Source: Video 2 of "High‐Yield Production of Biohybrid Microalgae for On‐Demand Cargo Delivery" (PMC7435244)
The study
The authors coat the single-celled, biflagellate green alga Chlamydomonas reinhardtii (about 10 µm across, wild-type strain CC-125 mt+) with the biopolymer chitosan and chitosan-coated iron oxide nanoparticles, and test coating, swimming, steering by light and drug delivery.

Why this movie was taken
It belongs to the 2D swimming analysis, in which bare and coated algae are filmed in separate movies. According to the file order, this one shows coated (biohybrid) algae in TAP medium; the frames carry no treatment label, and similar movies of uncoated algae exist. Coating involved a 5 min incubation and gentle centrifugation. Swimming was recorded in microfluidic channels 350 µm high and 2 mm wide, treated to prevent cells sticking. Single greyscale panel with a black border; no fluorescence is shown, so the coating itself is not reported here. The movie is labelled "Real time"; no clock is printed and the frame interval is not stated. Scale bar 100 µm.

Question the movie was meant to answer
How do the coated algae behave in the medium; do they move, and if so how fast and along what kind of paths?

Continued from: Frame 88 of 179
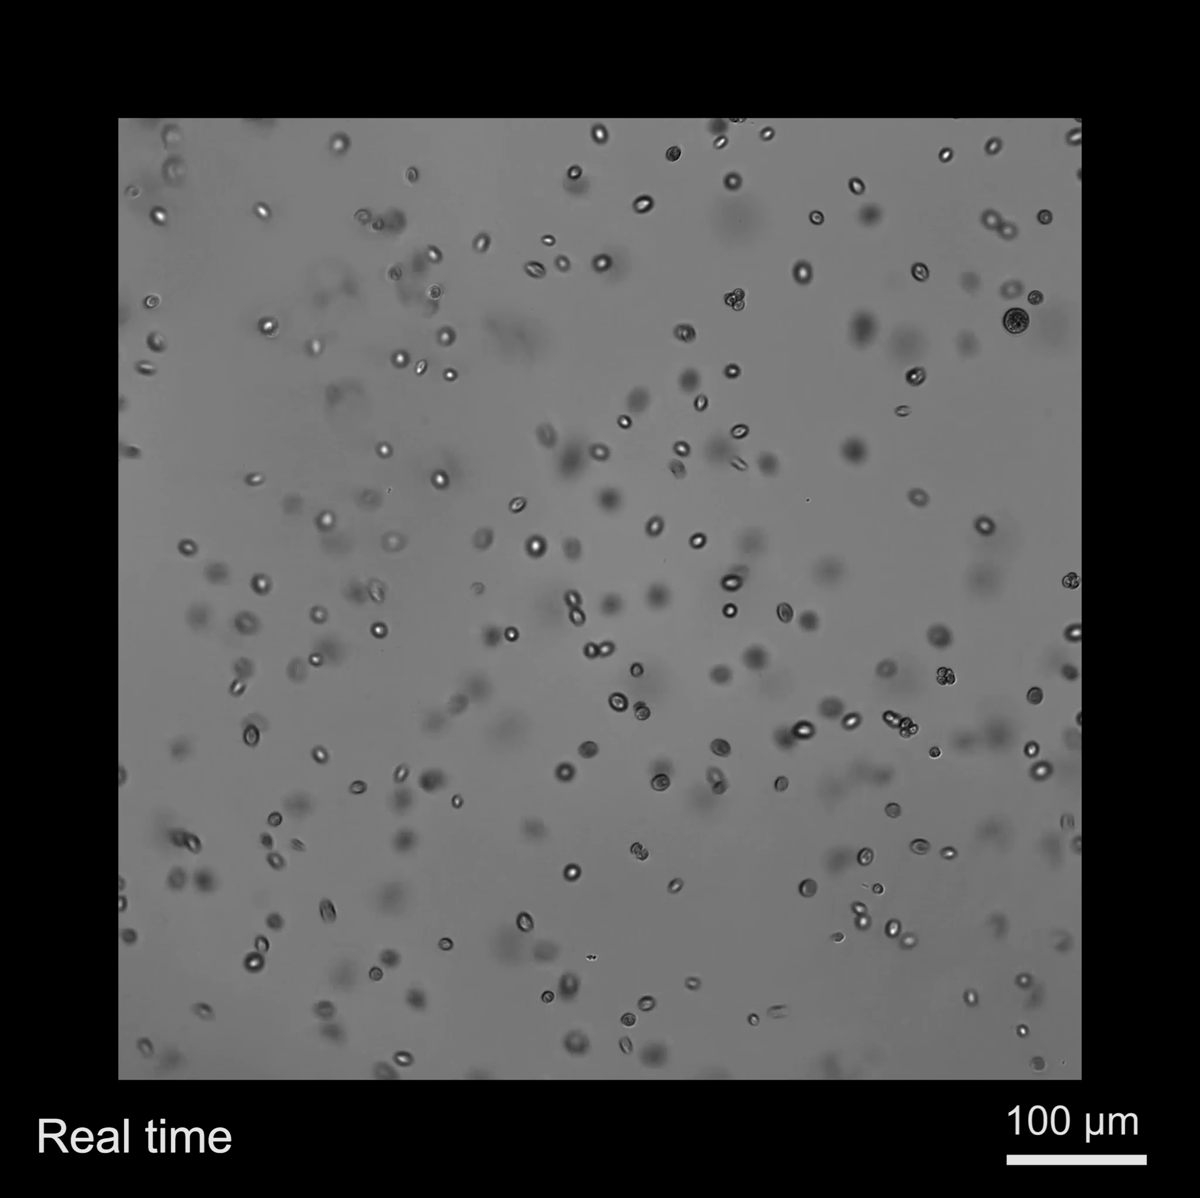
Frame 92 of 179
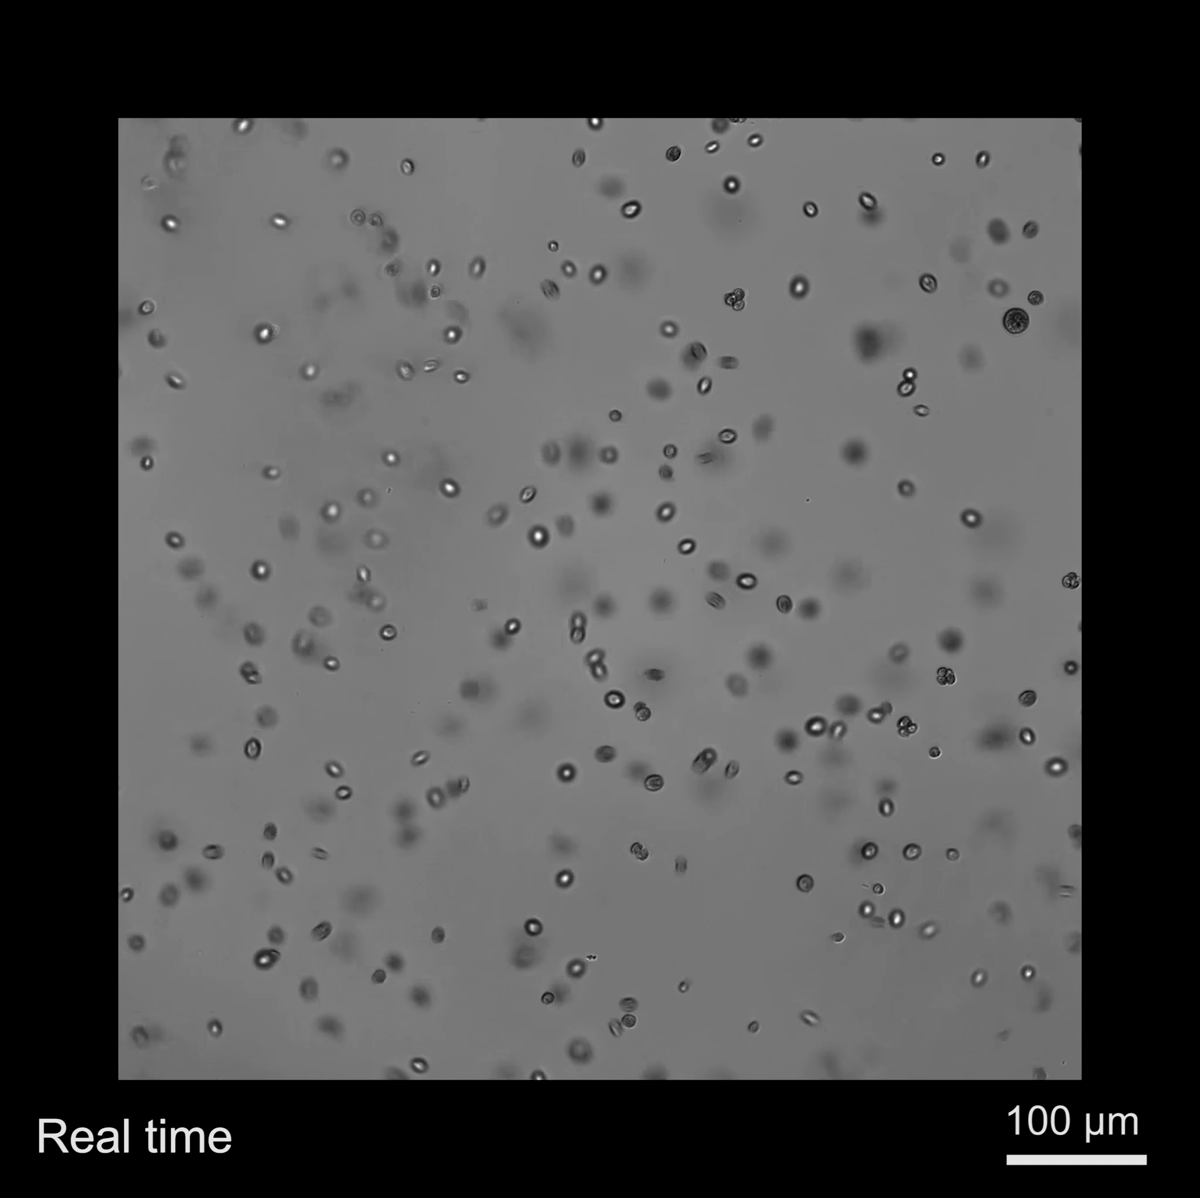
Two pairs of swimmers now stay together rather than parting at once, the first sign that contact may sometimes hold. In one, left of centre, the cells keep about 10 µm between centres while the pair swings steadily through roughly 100° and shifts about 11 µm, as two linked cells pulling in different directions might. Just above, another pair travels about 15 µm in tandem. Chitosan bridging could do this, but so could close hydrodynamic passing or curved paths that happen to cross; lasting contact is needed to decide.

Other encounters argue against general stickiness: one overlapping pair opens to about 25 µm, another to 10 µm, and the two swimmers at the group of four have drawn about 20 µm away, so they were not captured.

Near the centre, two round, slow cells become oval and their steps lengthen, in one from about 1-2 to 7 µm. They probably tilt from the channel's depth into the image plane, supporting the idea that some "slow" cells swim end-on. The groups of four and the large cell stay put.

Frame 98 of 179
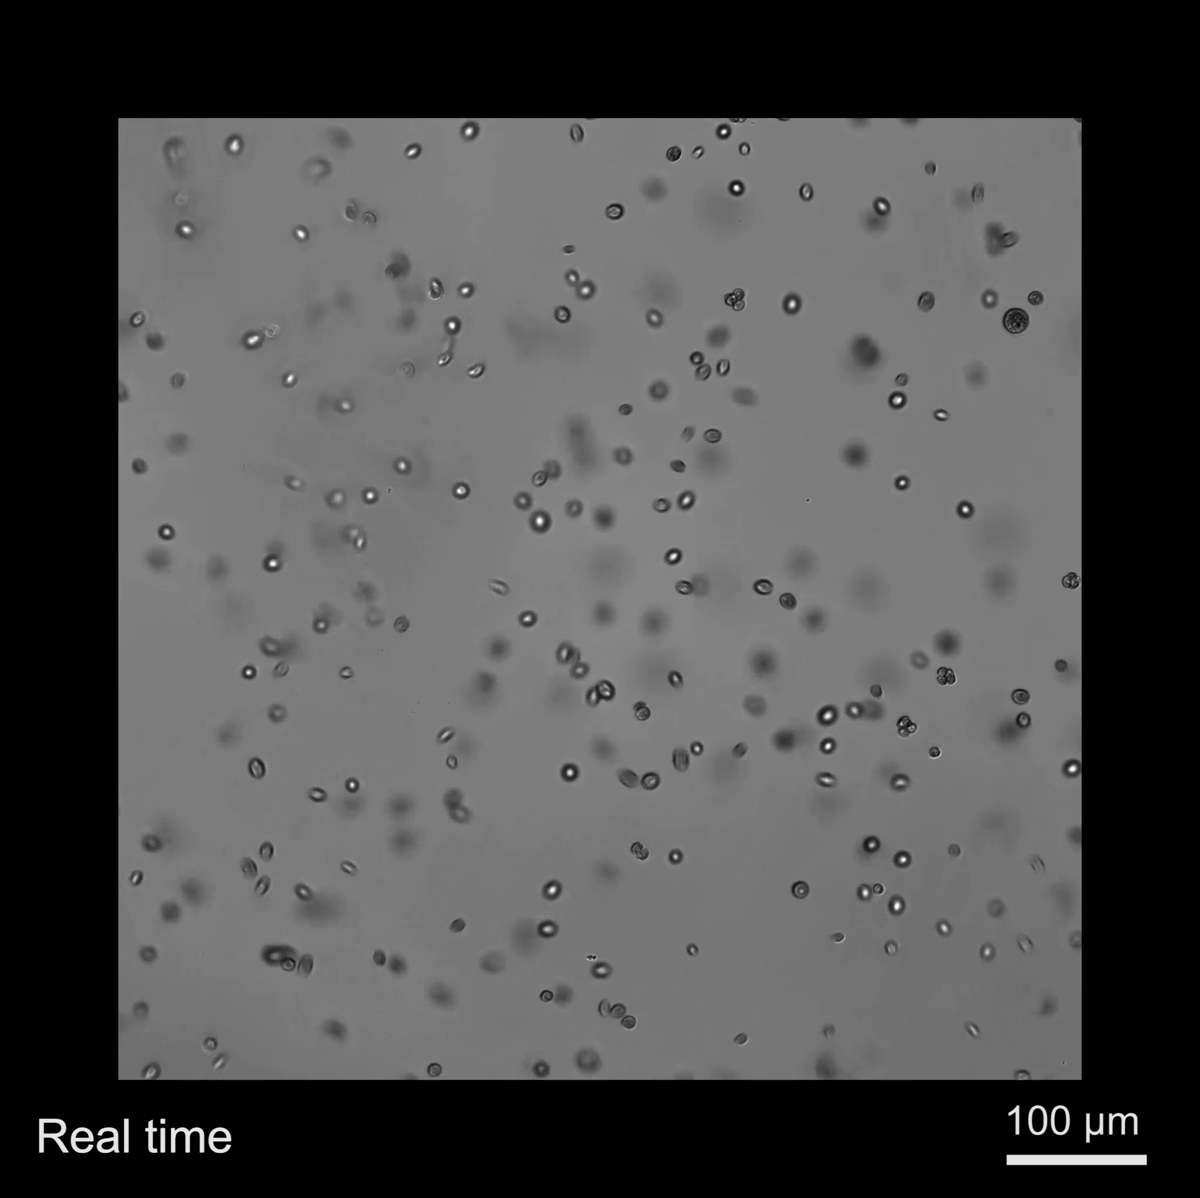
The swimmers go on beating, and one of the two pairs that seemed to hold together has come apart. The cells of the pair that had been swinging together widen from about 10 to 21 µm, so that rotation was more likely two curved paths crossing than a chitosan link. One of them now touches another swimmer. The pair above it still overlaps after moving about 20 µm, and remains the best candidate for adhesion. Another close pair, beside a group of four, opens from about 8 to 20 µm.

One cell above centre turns through more than 90° along about 30 µm of path, with steps staying near 8 µm and its long axis swinging with its heading. Such steering without slowing fits unequal flagellar pull; the bend seems tight and wide for ordinary helical wobble alone, though projection could exaggerate it. Two of the six frame steps repeat an image, so this took four visible moves.

The groups of four and the large cell stay put.

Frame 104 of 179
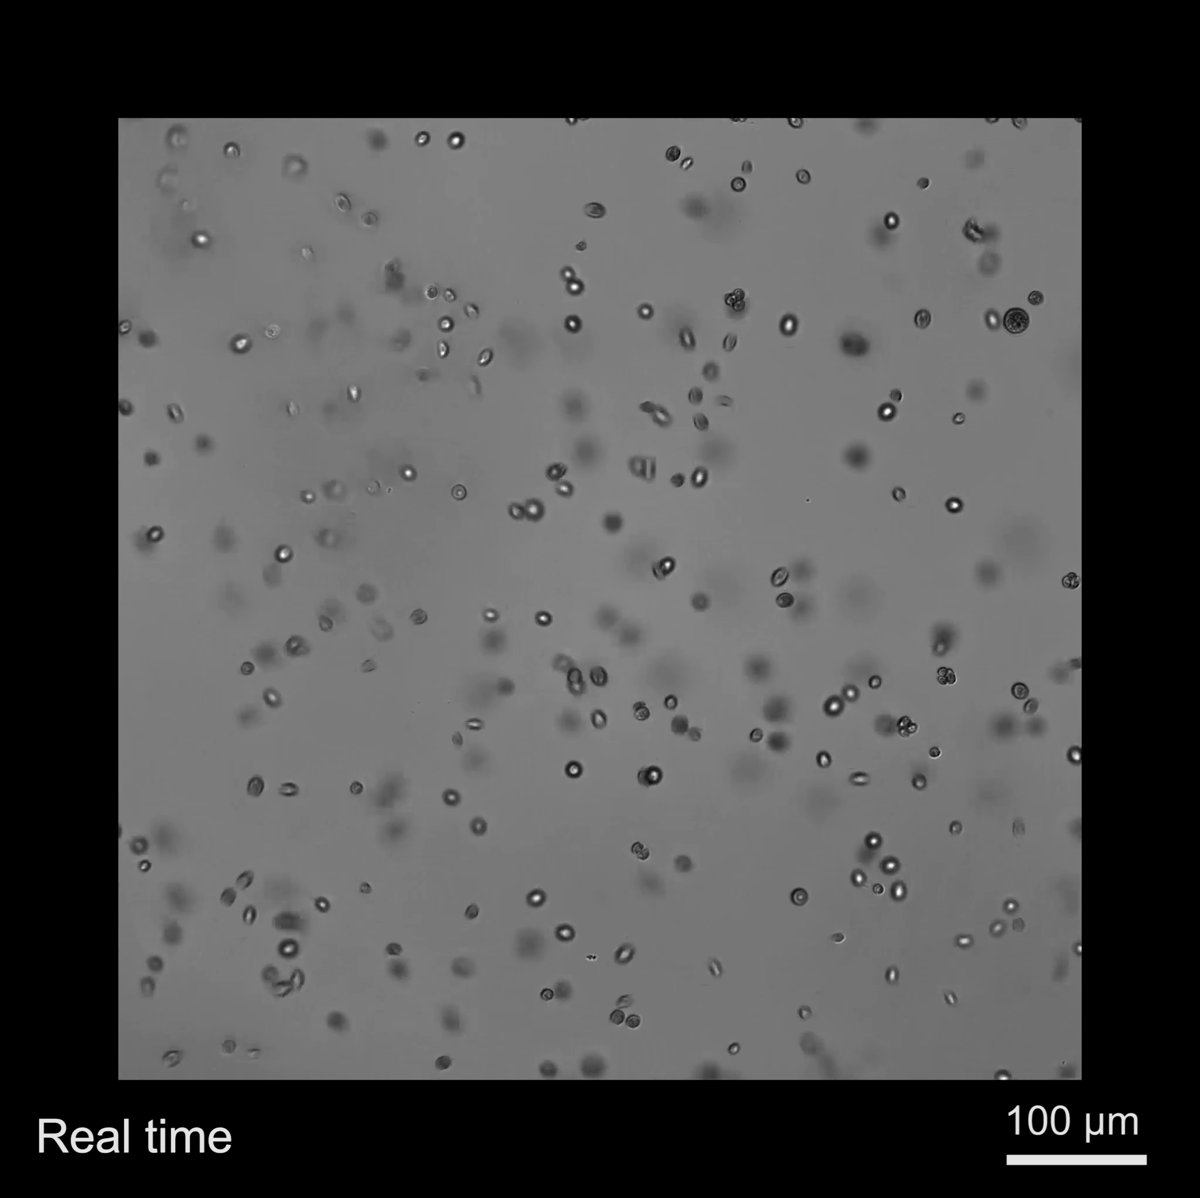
The cells keep swimming, and two show again that depth motion hides speed in a flat track. Above centre, one goes from round to a long oval as its steps grow from about 2 to 6-7 µm over 16 µm, so it probably tilted into the image plane. Nearby, a blurred cell becomes a sharp oval while covering about 17 µm, rising or sinking into focus as it goes. Frames 98 and 99 repeat one image, so not every frame step is movement.

Contact still does not predict capture. A touching pair below and left of centre opens from about 9 to 30 µm, which argues against strong chitosan bridging there. Two other pairs close from roughly 23 and 16 µm to overlap, with outcomes still open. Earlier overlaps left of centre remain hard to judge, because sharp and blurred cells lie at different depths and may never touch.

One swimmer has come about 15 µm to the edge of the large cell, which stays put with the groups of four.

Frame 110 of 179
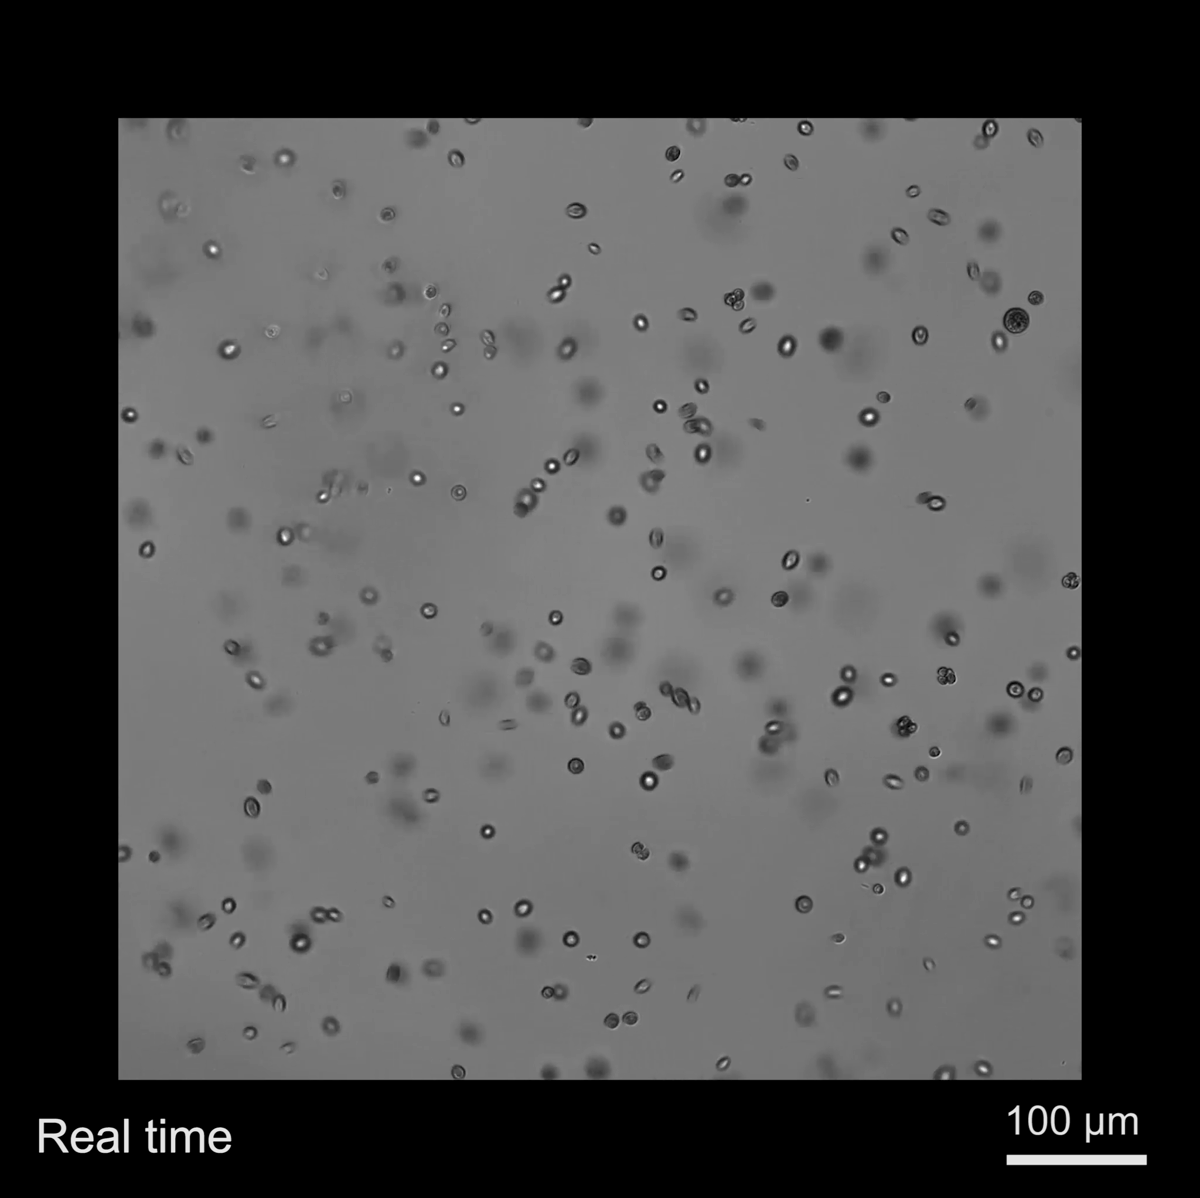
The cells keep swimming, and one small cluster now makes a better case for sticking than earlier pairs did. Just below the centre, two cells travel about 19 µm side by side, holding roughly 11-12 µm between centres and sharpening together, so they probably share a depth. A third draws close at their front. Chitosan bridging or parallel paths could explain this; continued travel in step would favour a link.

Elsewhere contact does not hold. Two pairs overlapping at the last note, near the centre and below it, open to about 25 and 16 µm. The swimmer beside the large cell moves about 16 µm along its side, so it was not captured, though it remains close.

Right of centre, two swimmers approach nearly head-on, closing from about 39 to 7 µm; they differ in focus and may cross at different depths. Frames 107 and 108 repeat one image. The groups of four and the large cell stay put.

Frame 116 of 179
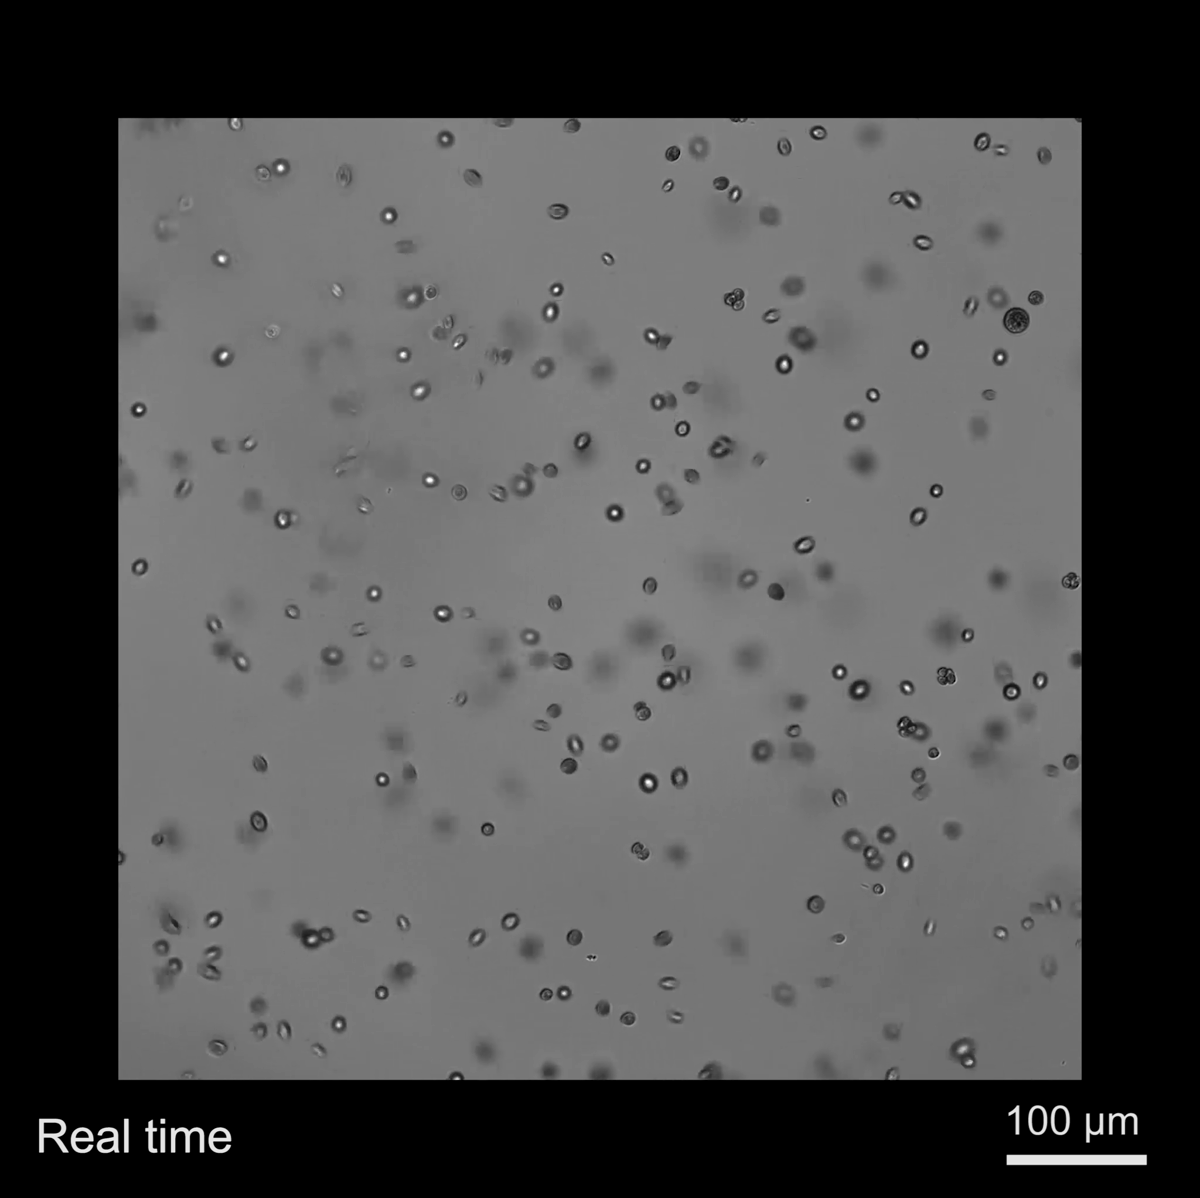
The cells keep swimming, and the cluster below the centre, which seemed to make a case for sticking, has partly come apart. Its leading cell pulls about 20 µm clear while the other two stay roughly 10-13 µm apart and change their alignment. That argues against chitosan holding all three, although a link between the remaining two is still possible.

The two head-on swimmers right of centre overlap, pass, and open to about 23 µm. The swimmer beside the large cell moves farther off, so that contact was brief. New encounters form above centre, where one pair closes from about 19 µm to overlap.

Pace also differs between cells. One right of centre covers only about 15 µm, in even steps near 4 µm, as its long axis swings round. It stays sharp and oval, so tilting into depth is unlikely to hide its speed, but it is no laggard: cells on straight stretches typically take 3-5 µm per visible move and only about a tenth exceed 6 µm. The 8 µm swimmers followed earlier are therefore the fast tail of the population. The repeated images leave four visible moves in these six frame steps.

The groups of four and the large cell stay put.

